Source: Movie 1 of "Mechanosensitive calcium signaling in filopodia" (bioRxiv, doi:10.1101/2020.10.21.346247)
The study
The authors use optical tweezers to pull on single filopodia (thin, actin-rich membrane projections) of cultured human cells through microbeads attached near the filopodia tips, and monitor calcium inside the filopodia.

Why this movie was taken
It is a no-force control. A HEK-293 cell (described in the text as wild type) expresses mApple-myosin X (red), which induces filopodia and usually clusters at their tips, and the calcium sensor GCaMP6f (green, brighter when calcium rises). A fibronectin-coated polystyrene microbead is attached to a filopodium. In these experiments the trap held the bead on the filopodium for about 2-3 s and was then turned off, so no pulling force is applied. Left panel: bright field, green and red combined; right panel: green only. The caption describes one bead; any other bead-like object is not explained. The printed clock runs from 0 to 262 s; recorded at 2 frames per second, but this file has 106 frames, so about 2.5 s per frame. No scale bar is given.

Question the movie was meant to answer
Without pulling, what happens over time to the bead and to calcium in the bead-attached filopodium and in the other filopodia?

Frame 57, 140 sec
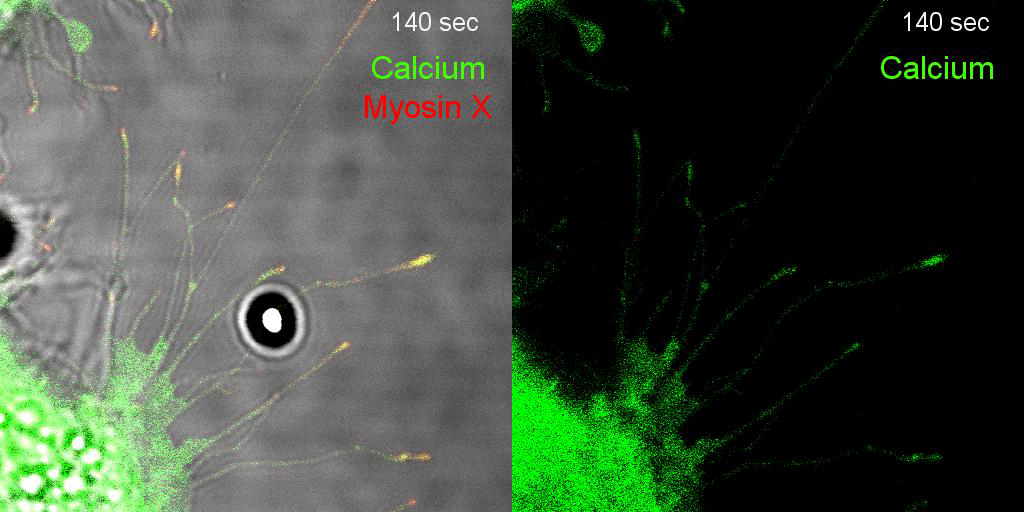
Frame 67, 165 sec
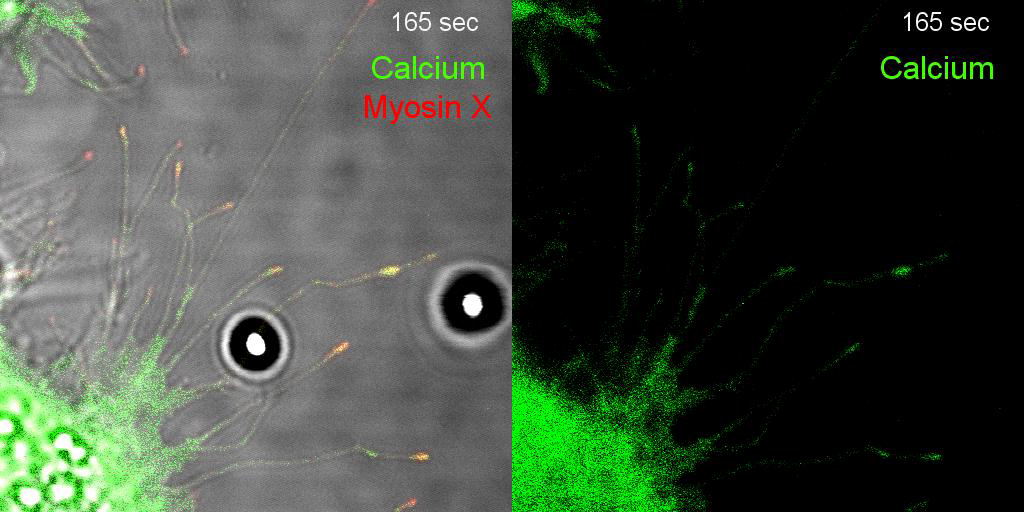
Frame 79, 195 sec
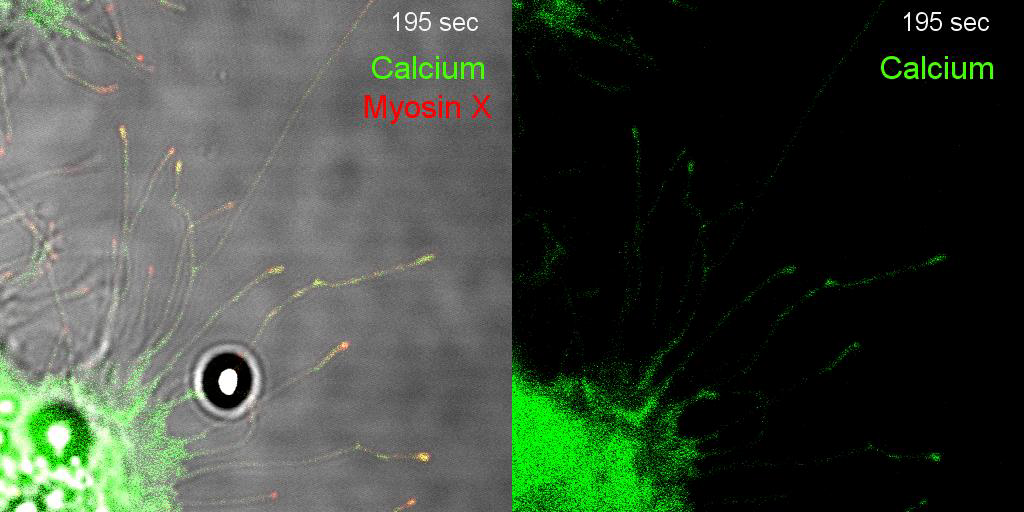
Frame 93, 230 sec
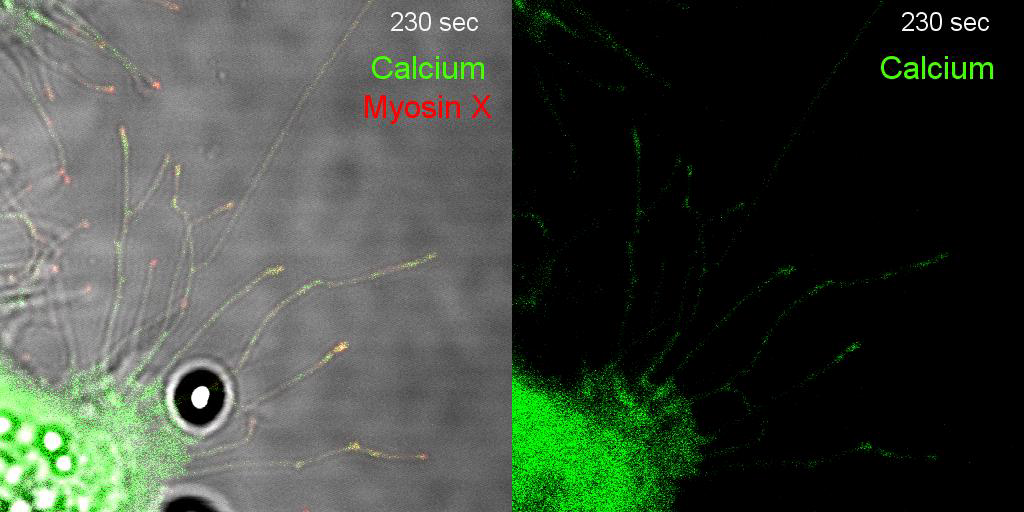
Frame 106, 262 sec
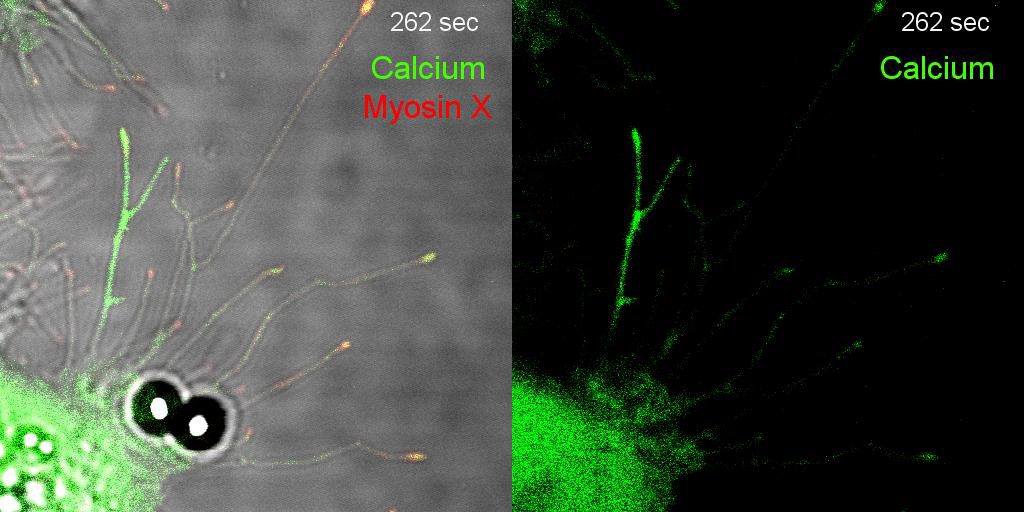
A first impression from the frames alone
A single branched filopodium behaves as its own calcium compartment and gives repeated, growing calcium rises. Seen: GCaMP6f rises weakly at about 220-222 s, about twofold at 235 s and severalfold at 257 s. It drops at 260 s and is bright again at 262 s. Shaft, side branch and spur light together, the lit stretch fades near the base, and the adjoining margin and neighbouring filopodia do not follow. Myosin X does not rise in proportion and the shape holds, which argues against refocusing. Established: a thin tube can in principle develop calcium changes separately from the cell body. Inference: calcium enters through this filopodium's own membrane, and the basal neck or local extrusion keeps it from spreading. Three growing episodes hint at an excitable or sensitising process, but that is too few to establish a trend.

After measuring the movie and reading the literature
One bead-free filopodium flashes with calcium by itself
One untouched, branched filopodium of seven measured lit up with calcium repeatedly within about 40 seconds while its neighbours and the cell edge stayed dim during the large flashes, a rare spontaneous burst of the kind the authors already report, citing this very movie.

Cause and entry route could not be tested: Movie 1 has no calcium-free medium, channel blocker or volume marker, and only about one recorded frame in five.

What is seen is real. One bead-free, branched filopodium of seven traced bursts repeatedly; one other bursts once at 85 s; five, including the bead filopodium, do not (strict test). The axis signal, near 97 display units, reaches 172 at 222 s and 224 at 235 s, jumps to 979 at 257 s, falls to 393 and returns to 813 as the file ends (confirmed in a wider window). Shaft, branch and spur all light at 257 s, while the margin (48 versus 47) and neighbours (20 versus 17) stay level (pictures). The red rise is only 7% of the green rise, within overlay or bleed-through.

Some measurements weaken the account. A looser test flags occasional frames in five of the six other filopodia, and one neighbour passes it at 220 s, so the two early rises are modest and isolation is firm only for the large bursts. Bright-field sharpness rises with the bursts, though the green overlay contaminates it.

Influx through the filopodium's own membrane is inferred by analogy. The pulled filopodium brightens in four of five other movies (2B, 3, 5A, 6) and not in EGTA (Movie 7). None of the five was shown to contain a repeated burst train in an unpulled filopodium.

A basal neck is not shown. In Movie 2B the tip rises first, the base follows over one to two seconds and the rim rises slightly. In Movie 6 the body rises 12%. Calcium signal can therefore reach the base and be diluted in the large body, which gives the same fade without a barrier (inference). In the last burst the branch recovers 6.9-fold and the lower half 1.6-fold, a single hint of distal entry.

The growing series is not supported: a small tip rise at 252 s and the 813 after 979 break the order, and there is one filopodium.

The paper already states that such filopodia occasionally burst and cites Movie 1. Figs 1-3, 5 and S1-S3 show pulled or bead-attached filopodia and focus controls, not this one. Spontaneous periodic filopodial entries are known in Xenopus growth cones (PMC3907062). What is left is a small lead: whether an unpulled filopodium can enter sustained oscillation, which the unshortened recording could show.

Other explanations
1) Refocus or shaft swinging into plane (about 4%): for, bright-field sharpness rises with the bursts; against, that measure contains the green overlay, neighbours stay flat, shape and position hold (<=0.3 px), signal reverses within 5 s. 2) Splice or gain step (<1%): beads advance, body and margin level. 3) Volume change (about 4%): no volume marker, so untested; speed and constant outline argue against. 4) Calcium invading from the body (about 3%): margin level, base dimmest. 5) Early rises at 220-235 s as noise or small movements (about 15% for 220-222 s, 7% for 235 s): loose-test events occur in 5 of 6 other filopodia, but the strict test picks only the target and the known lower-right burst. 6) Local tension or the second bead's arrival as trigger (about 20%, compatible with the main explanation): rises at 222 and 235 s precede the bead contact at about 247 s; tension not measurable. 7) True basal diffusion barrier (about 10%, compatible): not separable from a body sink.

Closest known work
Nearest: source preprint 10.1101/2020.10.21.346247 (opened): same movie, same phenomenon, cited as spontaneous bursts; it does not describe this filopodium's several peaks over 40 s. PMC3907062 (opened, passages): spontaneous periodic Ca entries in Xenopus growth-cone filopodia, independent of growth-cone transients, many starting at tips, STIM1/TRPC1-dependent; differs in cell type, membrane-tethered sensor, fast imaging. PMC5146291 (opened, passages): L-type channels and Ca entry at MYO10 filopodia with GCaMP6s; no repeated single-filopodium bursts in the passages read. PMC9414478 not opened. Gomez 2001 and Robles 2003 seen only as references. Left as new: only that one unpulled filopodium gave two weak and two strong peaks, a detail of a known behaviour.

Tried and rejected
The first wide-window z-score returned no events, because the running median at the file end absorbed the last frames; corrected with a fixed end baseline. Its neighbour z-scores at frames 104-106 share that flaw, so a check repeats them. Bright-field sharpness was rejected as a focus control because of the green overlay. Burst maps in other movies were dominated by moving margins, so they are no screen for spontaneous bursts. The statement in my first draft that Movie 6 has a quiet body was too strong (+12%). No diffusion estimate: no scale bar.

